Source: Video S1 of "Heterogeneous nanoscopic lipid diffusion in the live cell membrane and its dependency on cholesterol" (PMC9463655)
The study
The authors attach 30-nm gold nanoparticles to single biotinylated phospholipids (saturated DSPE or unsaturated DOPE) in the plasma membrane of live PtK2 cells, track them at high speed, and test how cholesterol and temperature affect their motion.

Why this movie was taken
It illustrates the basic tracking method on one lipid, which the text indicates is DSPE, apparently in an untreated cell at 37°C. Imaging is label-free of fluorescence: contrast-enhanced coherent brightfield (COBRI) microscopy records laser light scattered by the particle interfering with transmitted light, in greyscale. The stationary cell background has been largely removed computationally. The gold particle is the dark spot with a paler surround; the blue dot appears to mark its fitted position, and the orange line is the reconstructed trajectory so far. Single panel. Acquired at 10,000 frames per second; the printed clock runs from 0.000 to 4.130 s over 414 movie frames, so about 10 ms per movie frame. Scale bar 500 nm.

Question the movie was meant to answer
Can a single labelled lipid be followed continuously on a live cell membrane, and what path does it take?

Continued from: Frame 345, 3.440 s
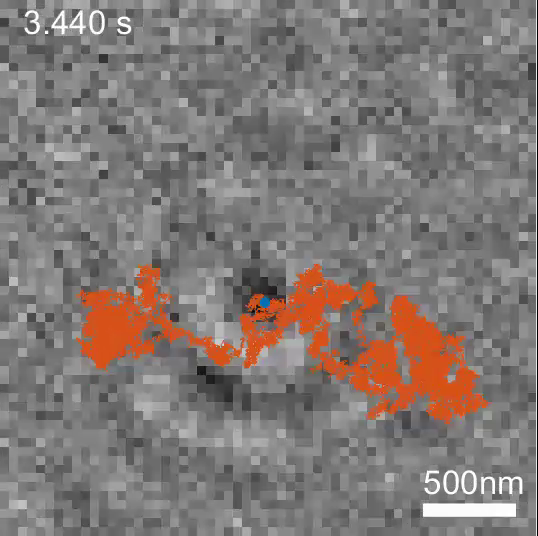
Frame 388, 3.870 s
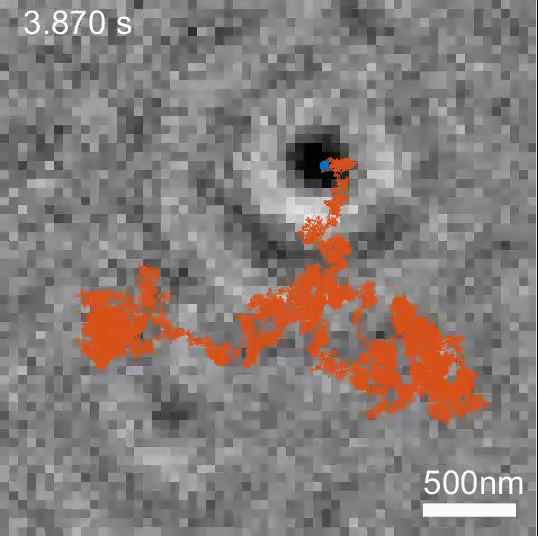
The labelled lipid has broken out sideways from the elongated band of membrane it explored for over three seconds, which argues against a lasting channel or barrier along that side. It first moved about 225 and 135 nm back over old ground, filling much more of the loop's interior. By 3.660 s it had shifted roughly 240 nm onto fresh membrane, then moved about 200 nm sideways, 335 nm farther out and 150 nm more. The new track has two clusters, each about 150 to 170 nm wide, joined to thin strands.

These 70 to 80 ms moves imply about 0.17 µm²/s, near the preceding estimate, and the 10-ms steps are no larger than before. The net 800 nm is about 1.5 times the distance typical of independent moves of this size, so free diffusion suffices; the clusters could also reflect brief cortical corrals. Two neighbouring spots shift only about 50 to 100 nm, in different directions, during the 335-nm move, so drift cannot account for it. The gold's modestly stronger contrast could reflect a change in membrane height, but background subtraction could also cause it.

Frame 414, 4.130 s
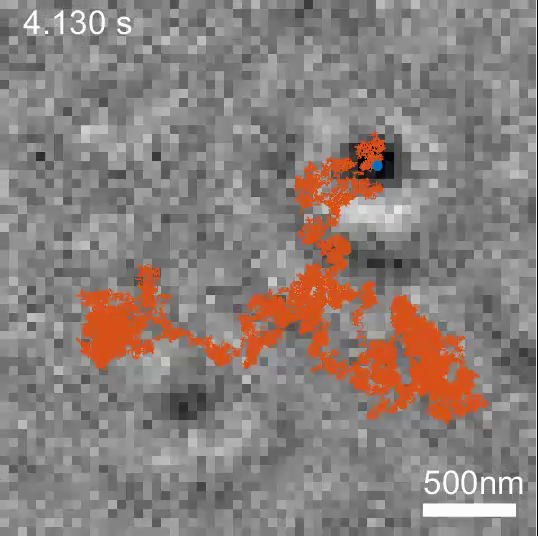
The labelled lipid looped back across its recent outward strand and came out on the other side, so that strand marked no barrier. It first moved about 110 nm in each of two intervals, down one flank and back toward the strand. Between 3.960 and 4.000 s it crossed, shifting about 260 nm onto fresh membrane. Moves of about 85 to 115 nm then took it up and partway back, filling a new cluster some 160 nm wide.

These 40 to 50 ms moves imply about 0.11 µm²/s, and the net 285 nm is slightly less than independent steps would typically give, so the previous outward excursion has not continued as directed transport. The clusters could still be brief cortical corrals.

Over 4.13 s the lipid ended roughly 1.7 µm from its first patch, with the gold followed without a visible gap. Its irregular, self-crossing path fits diffusion with possible transient hindrance; one lipid cannot separate cholesterol, cortex or tag effects.

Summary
A phospholipid, probably DSPE, diffuses in the fluid plasma membrane of a live PtK2 cell, pushed sideways by thermal collisions, and the 30-nm gold on its headgroup reports its position. The lipid stayed in a patch about 400 by 450 nm for roughly the first 0.6 s, turning back more often than a free walk would, then left by a narrow path and closed a small loop by 1.02 s. It alternated lingering with quick shifts until 1.48 s. From then until about 3.2 s it explored two neighbouring regions, and between 1.74 and 1.92 s it almost stopped before moving on. It wandered back to the old loop by 3.44 s, broke out sideways onto fresh membrane by 3.87 s, and at 4.13 s lay about 1.6 µm from its start.

Its 10-ms steps imply about 0.14 µm²/s overall, but single tenths of a second range from about 0.01 to 0.4, more variation than one constant mobility produces. After the first patch, mobility averaged about 0.13 µm²/s whether measured over 10 or 200 ms, so the later slow spells were temporary and averaged out. The reversals argue against directed transport, and independently moving neighbouring spots argue against drift. Diffusion with transient hindrance fits best. In other work the cortical actin mesh is the leading cause: blocking its branching sped up another phospholipid in PtK2 cells, while cholesterol oxidase changed nothing for that lipid in two other cell types [PMC4484492]. Nothing in this movie reports actin or cholesterol.

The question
The movie clearly shows that the tagged lipid can be followed for 4.13 s. The fit stays on the gold and the path grows without a visible gap, as the frames at 0.000, 1.020, 1.480, 2.270 and 4.130 s show. The path is an irregular, self-crossing walk spanning about 2.2 by 1.6 µm, with dense clusters joined by thin strands. It is seen at 1.480 s and most fully at 4.130 s.

The answer is only partial on two points. The movie cannot prove that the gold holds just one lipid, because crosslinking would be invisible. And although the path departs from free diffusion at one constant mobility, it cannot show what hinders the lipid or what cholesterol does.

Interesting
1. The lipid almost stopped from 1.74 to 1.92 s, with about 0.02 µm²/s inside roughly 100 nm, then recovered (1.760 and 2.130 s). Simulated walks of constant mobility did not reproduce its slowest tenth of a second. It might have been held by an immobile protein, or the gold might have bound a second lipid. Confidence is high that it slowed, low on the cause. Compare how often such stops occur with gold carrying one or many binding sites.

2. The path forms clusters often 130 to 170 nm wide, joined by thin strands (1.480 and 4.130 s). They could be leaky cortical corrals, though random walks also cluster. Similar work on gold-tagged DSPE in PtK2 cells found compartments of about 100 nm held for 8 to 10 ms [PMC12597221], too brief to resolve at one position per 10 ms, so these clusters may each span several. Confidence is low to moderate. Compare many full-rate tracks with simulated diffusion, then repeat after mild actin disruption.

3. A strip beside the later regions stays partly unvisited at 4.130 s, although the lipid crossed its lower end by 3.170 s. It might mark a local obstacle, such as a protein cluster, or simply chance. Confidence is low. Map many lipids over the same membrane and image actin or adhesion proteins there.

